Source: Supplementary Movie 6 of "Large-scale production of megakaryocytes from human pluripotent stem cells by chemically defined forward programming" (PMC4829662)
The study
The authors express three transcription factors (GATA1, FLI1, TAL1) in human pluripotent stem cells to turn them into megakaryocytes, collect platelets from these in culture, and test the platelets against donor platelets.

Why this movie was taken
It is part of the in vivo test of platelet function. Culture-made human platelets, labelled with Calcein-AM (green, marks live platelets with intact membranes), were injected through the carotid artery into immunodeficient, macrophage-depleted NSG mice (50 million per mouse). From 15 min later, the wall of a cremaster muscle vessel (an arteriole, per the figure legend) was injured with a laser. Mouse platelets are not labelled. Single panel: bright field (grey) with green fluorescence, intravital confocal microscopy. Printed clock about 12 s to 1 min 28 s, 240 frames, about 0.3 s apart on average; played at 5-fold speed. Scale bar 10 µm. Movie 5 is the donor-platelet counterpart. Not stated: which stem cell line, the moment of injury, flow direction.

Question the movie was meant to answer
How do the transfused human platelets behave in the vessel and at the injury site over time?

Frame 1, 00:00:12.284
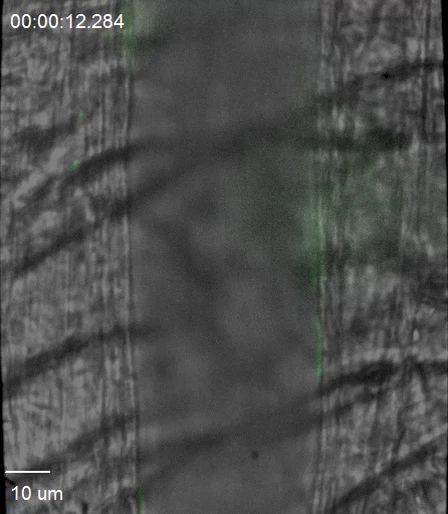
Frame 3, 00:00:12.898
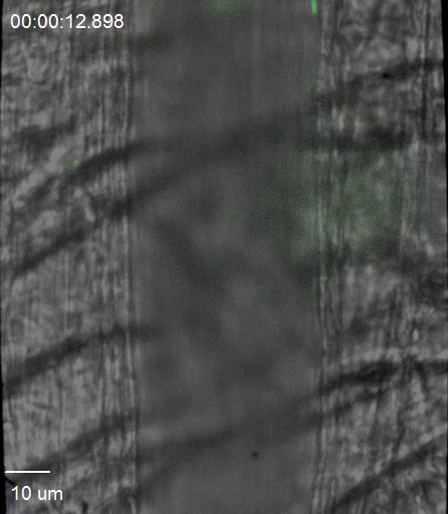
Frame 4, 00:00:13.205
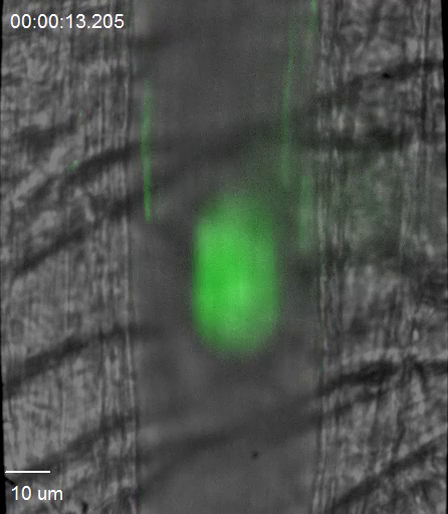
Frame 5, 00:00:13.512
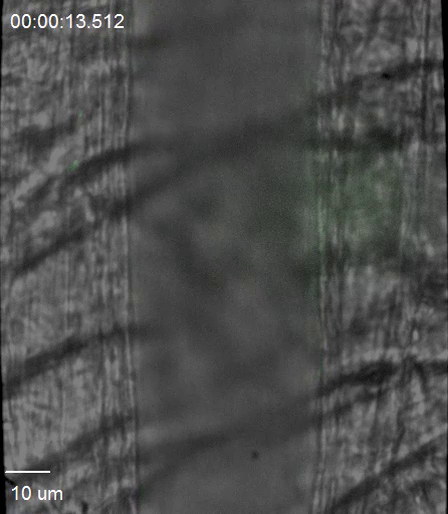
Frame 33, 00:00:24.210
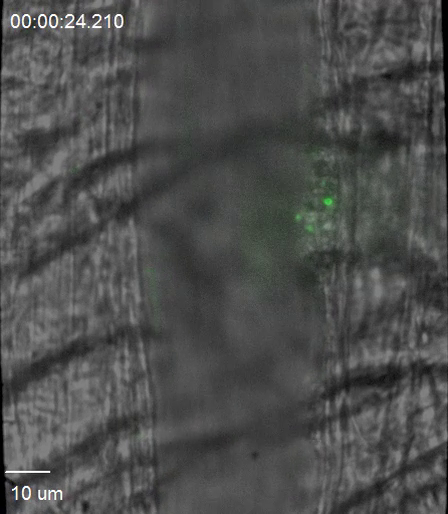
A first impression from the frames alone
A fixed haze marks the future injury site before the plug exists. Seen: in the pre-injury frames a stationary diffuse calcein-channel haze spans the wall, the adjoining tissue and the lumen edge at nearly the same place and length as the later plug. The opposite wall has no equivalent. The notes call it background but do not link it to the injury site. Inference: possible sources are an earlier or failed laser exposure, out-of-focus human platelets already on the upper or lower wall, dye leaked into tissue, or uneven illumination with fibres framing the patch. If it is prior damage, the baseline is not truly uninjured and early capture may have been primed.

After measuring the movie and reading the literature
Green haze at injury site precedes the injury
In one movie of one vessel, a soft green glow already covers the spot on the wall that is later injured; it is most likely blurred background light, and it fades rather than brightens after the injuring shot.

What cannot be tested comes first. There is one movie, one vessel and one injury, with no depth stack, no image before platelet injection, no frames before 12 s and no laser log. The origin of the haze is therefore inferred.

The observation itself holds. In all 8 frames before the laser shot, which I place in the clock gap between 14.4 and 16.8 s, a soft green glow lies over the right wall, the tissue beyond it and the lumen edge: 7-8 grey levels in the tissue against 0.2 opposite. It is about 28 µm by 21 µm, and its centre is level with the first bound spot along the vessel (under 1 µm) but about 4 µm off it across the wall.

The glow passes smoothly through dark fibres and across the lumen border, as blurred light from outside the focal plane would. Fibre framing and uneven lighting fit poorly. I first took it to move with the muscle, but although the correlation is 0.58 with time removed, a circular-shift null gives p = 0.31, so that stays suggestive.

Is it the mark of an earlier shot? The one shot in view altered the wall, yet the tissue glow did not rise: 8.96 to 8.07 in the inner ring. No platelet was held at the wall beforehand: 0 persistent bright wall pixels before, 160 after. This weakens the idea of a primed wall. Against my own reading, the glow is flat for 2.1 s before the shot and then falls by about 10% per second, slowing to about 2%. Steady bleaching does not predict that. A slight focus change, loss of emitter at the shot, or compression steps might, and none is tested. The alignment along the vessel also stays unexplained unless the operator aimed there.

The donor movie shows no such glow (0 of 1), though its display floor is clipped.

The paper shows the haze faintly in Fig. 6i but does not discuss it. Methods as read mention no background subtraction, and Supplementary Figs 5 and 6 do not show this experiment. The plotted result counts discrete platelets, so it should be little affected (inference). The nearest paper, PMC8913794, reports laser-damage autofluorescence in the same channel and images before each injury to correct for background.

I commit to out-of-focus background light at about 0.5, earlier laser damage at about 0.25. A primed wall is undecided and not favoured. The lesson is ordinary: take a pre-injury image and subtract it.

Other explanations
1. Earlier or failed laser exposure left fluorescent damaged tissue (about 0.25). For: match along the vessel; record starts at 12 s; excess laser dose is known to cause 488-channel autofluorescence (PMC8913794); the fade begins around the shot. Against: the 1 shot in view added no haze; haze centre about 4 µm off the first spot; 0 bound platelets at the wall before; no haze in Movie 5 (weak).
2. Labelled platelets or debris on the upper or lower wall: one possible emitter within the best explanation, about 0.15 of its 0.5. For: right channel, blurred. Against: centred over tissue outside the lumen. Not separable without z.
3. Dye leaked into tissue (about 0.15). For: diffuse; could fade by washout. Against: confined, no early broadening, glow reaches over flowing lumen.
4. Uneven illumination or fibre framing (about 0.06). Against: bright streaks at the left wall and along the vessel, no fibre imprint; fades while bright-field level stays constant. Movement with tissue, which would exclude it, is not established.
5. Codec, detector or reflection artefact (about 0.04). Against: large steady level difference in one patch, absent in Movie 5. Compression does make it blocky and stepped.

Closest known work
Nearest, opened in passages: PMC8913794, laser injury of mouse mesenteric veins. It reports autofluorescence of laser-damaged tissue in the 488 and 546 channels, 488-channel autofluorescence of vessel elastin, and a z-stack before each injury for background correction. Same: green background at a laser site is a recognised problem. Differs: there damage glow follows exposure; here the haze precedes the visible injury and does not rise with it. Left as new: only that this one movie has an uncorrected haze at its injury site.
PMC7506017 (opened, passages): yellow autofluorescent products after ablation of heart muscle.
PMC5442763 (opened, passages): iPSC platelets in laser-induced thrombi in NOG mice; no haze in passages found.

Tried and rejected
Movement with tissue: claimed in my first draft, now reduced to suggestive after the circular-shift null gave p = 0.31. Simple bleaching from the first frame: not supported, as the level is flat before the shot. Median-based fade slopes were dropped because compression steps gave zero slope; means were used. Laser shot as haze source: no step up. Diffusing dye: no early broadening; late fits shrink with the display floor and were not used. Fibre framing: no imprint. Movie 5's injury could not be timed from bright field, since the control region changed as much. The bright-field injury outline in Movie 6 ran along the wall and gave no useful centre. Six literature searches found no pre-injury haze in this setting.

